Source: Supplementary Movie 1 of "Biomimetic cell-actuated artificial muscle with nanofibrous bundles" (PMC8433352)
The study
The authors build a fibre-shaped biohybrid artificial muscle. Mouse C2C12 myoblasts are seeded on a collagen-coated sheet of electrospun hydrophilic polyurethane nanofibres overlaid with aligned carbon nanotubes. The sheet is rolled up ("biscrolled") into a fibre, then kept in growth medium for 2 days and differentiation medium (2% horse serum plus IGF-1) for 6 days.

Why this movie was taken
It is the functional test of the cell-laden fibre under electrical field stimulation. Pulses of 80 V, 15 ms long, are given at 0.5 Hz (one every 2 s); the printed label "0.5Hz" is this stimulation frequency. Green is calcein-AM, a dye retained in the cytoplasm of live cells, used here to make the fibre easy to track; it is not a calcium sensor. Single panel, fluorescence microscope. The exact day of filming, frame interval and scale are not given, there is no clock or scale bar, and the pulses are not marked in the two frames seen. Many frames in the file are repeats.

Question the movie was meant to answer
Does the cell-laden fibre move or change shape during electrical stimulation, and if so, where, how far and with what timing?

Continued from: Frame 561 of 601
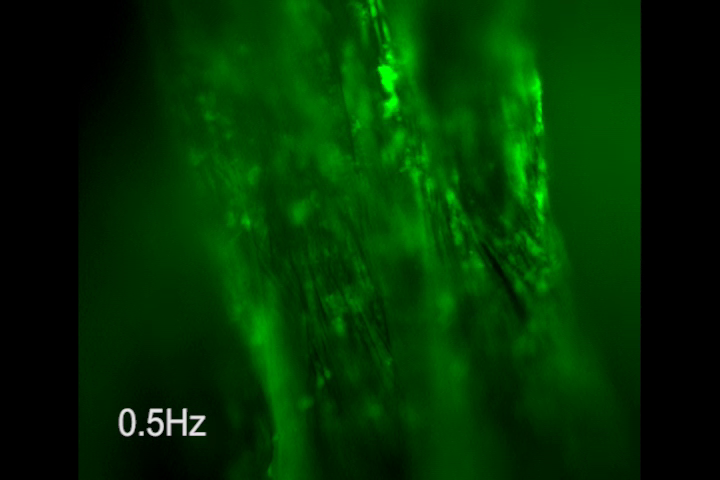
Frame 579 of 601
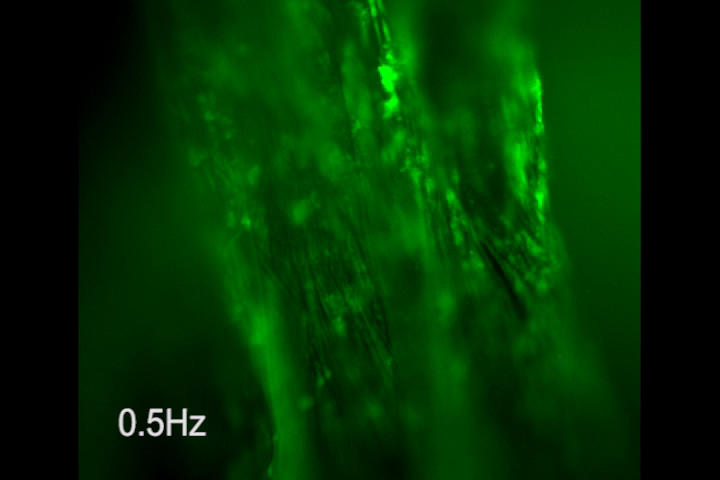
The fibre stays at rest up to the edge of the forecast, and no sixth movement has begun by 579. The inner-ridge clusters, free edge and dark strand keep their positions, spacing and sharpness throughout.

This does not count against pacing. The fourth and fifth movements began between 417 and 419 and between 497 and 499, so a start a frame or two after 579 would still be on time.

If myotubes drive the movements, they are probably still relaxed, or only just being triggered, with no visible build-up of tension beforehand. That fits activation by a discrete pulse, but a field force on the nanotubes would also arrive without warning. Calcein-retaining clusters remain in place, with no visible detachment or gross leakage.

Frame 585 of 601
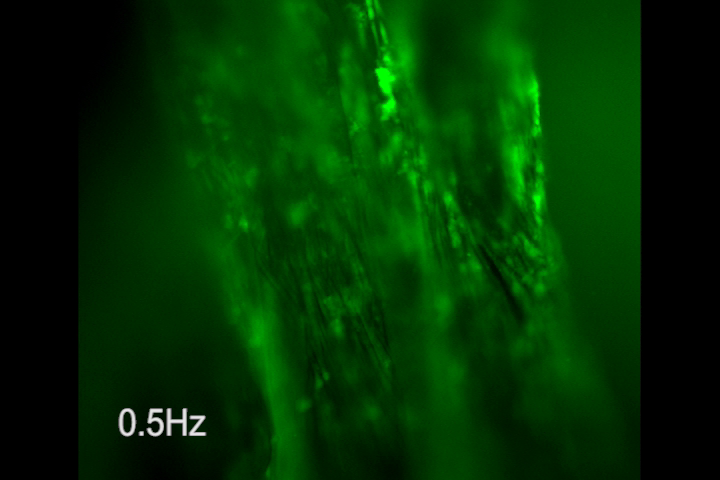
The fibre makes its sixth brief movement, so the response has now kept the expected rhythm over five intervals. It is still at rest at 579. By 581 the inner-ridge clusters, free edge and dark strand have all moved down the fibre together by about 12% of the main cluster's length, and the fine strands are soft, again suggesting some bending or tilting through focus. By 585 about two thirds of the lengthwise shift is gone and the strands are crisp, but most of the sideways shift remains.

If myotubes drive this, a pulse probably releases calcium in many cells almost at once, and the slower return combines calcium reuptake with recoil of the polyurethane. The outward shift is close to that of the fourth and fifth movements, which gives no hint of fatigue or lost cell grip. Ridge and edge still keep their spacing, so local shortening remains unseen, although the far flank again moves less. Regular timing supports pulse-driven motion, but a cell-free or contraction-blocked fibre is still needed to exclude a field force on the nanotubes.

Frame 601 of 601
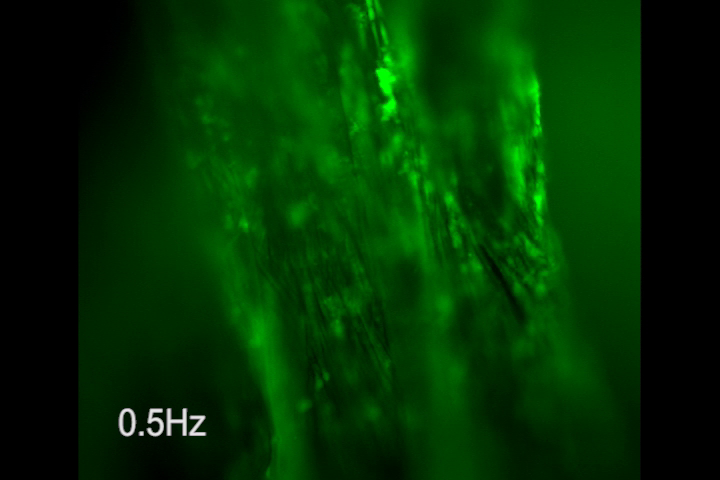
The fibre wavers briefly after its sixth movement and ends the movie at rest in a shifted position. The inner-ridge clusters, free edge and dark strand rebound a little down the fibre between 585 and 587. They then ease part of the way back up by about 593 and are almost still to 601. They stay down the fibre from their place at 579 by roughly 40% of the outward jump. If myotubes drive the motion, they have probably relaxed, while the roll may have caught at a new position; some retained tension is also possible. Clusters still retain calcein, with no visible detachment.

As a whole, the fibre makes six brief outward movements of about 7-13% of the main cluster's length, separated by five intervals of about 80 frames. Recovery is variable, so the resting level moves up or down between cycles. Matching the interval to 2 s remains an assumption without a clock or pulse marks. Ridge and edge move together while the far flank moves less, so the movie shows displacement with slight bending or shear, not local shortening. Synchronous myotube twitches are plausible, but a passive field response of the nanotube scaffold remains possible.

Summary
C2C12 cells grip a rolled polyurethane and nanotube scaffold. If they have become myotubes, each field pulse should depolarise them and release stored calcium. Myosin would then pull on actin, and adhesions would pass the force to the scaffold. Calcium reuptake and elastic recoil would restore its length.

The fibre rests at 151–173 and jumps down its axis six times, starting between 175–177, 255–257, 335–337, 417–419, 497–499 and 579–581. The five intervals are each 80–82 frames. If that equals the 2 s stimulation period, each rise takes no more than about 0.1 s. Recovery varies: the fifth jump reverses within about 0.05 s of its farthest visible point, while the third and fourth still hold nearly half of their shift 2–4 frames after it. Late steps back up the fibre follow the second (275–281) and third (351–359) jumps by about 20 frames, with a weak one near 437. The resting level therefore moves up or down between cycles, with slight creep. Live-cell clusters keep their calcein and their places on the scaffold through 601.

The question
Mostly. The fibre does move: the imaged region shifts down the axis, with a smaller sideways part, by about 7–13% of the main cluster's length. Frames 255–261, 335–341, 417–423, 497–503 and 579–585 show this best; 173–179 is smaller. The regular spacing supports pulse-driven motion, but without a clock or pulse marks neither 0.5 Hz nor the delay after a pulse can be confirmed. At a standard 30 frames per second the interval would be about 2.7 s, so playback may be slowed. Without a scale, the distance stays relative. Shape change is limited to slight bending or shear: the far flank moves about 10–40% less than the ridge and free edge, and mid-roll strands soften. No lengthwise shortening of the region can be separated from this. The movie cannot separate muscle contraction from a passive field force on the nanotubes.

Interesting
1. Ridge and free edge move together, but the far flank moves less in all six movements. The pull may come from elsewhere along the fibre or be stronger on one side, bending or swivelling the roll. I am fairly sure of the uneven movement, unsure of its source. Strain mapping along the whole fibre, with both ends in view, would locate it.

2. The return is sometimes very fast and sometimes held, then completed in a late step or not at all. In related work, single C2C12 myotubes took about 0.34 s to relax halfway and a cell-laden nanotube sheet about 0.18 s (PMC4879622). Fading muscle force, scaffold recoil, and a roll that sticks and slips could all contribute. My confidence in the cause is low. Calcium imaging with timestamped pulses, blebbistatin or dantrolene, and a cell-free fibre would separate these.

3. Calcein-retaining cells appear concentrated along an inner ridge and one free edge. Uneven seeding, or poor oxygen and nutrient supply inside the roll, could limit and skew the force. Confidence is low to moderate, since much tissue is out of focus. Sections stained for nuclei, myosin heavy chain, sarcomeric α-actinin and cell death would test this.

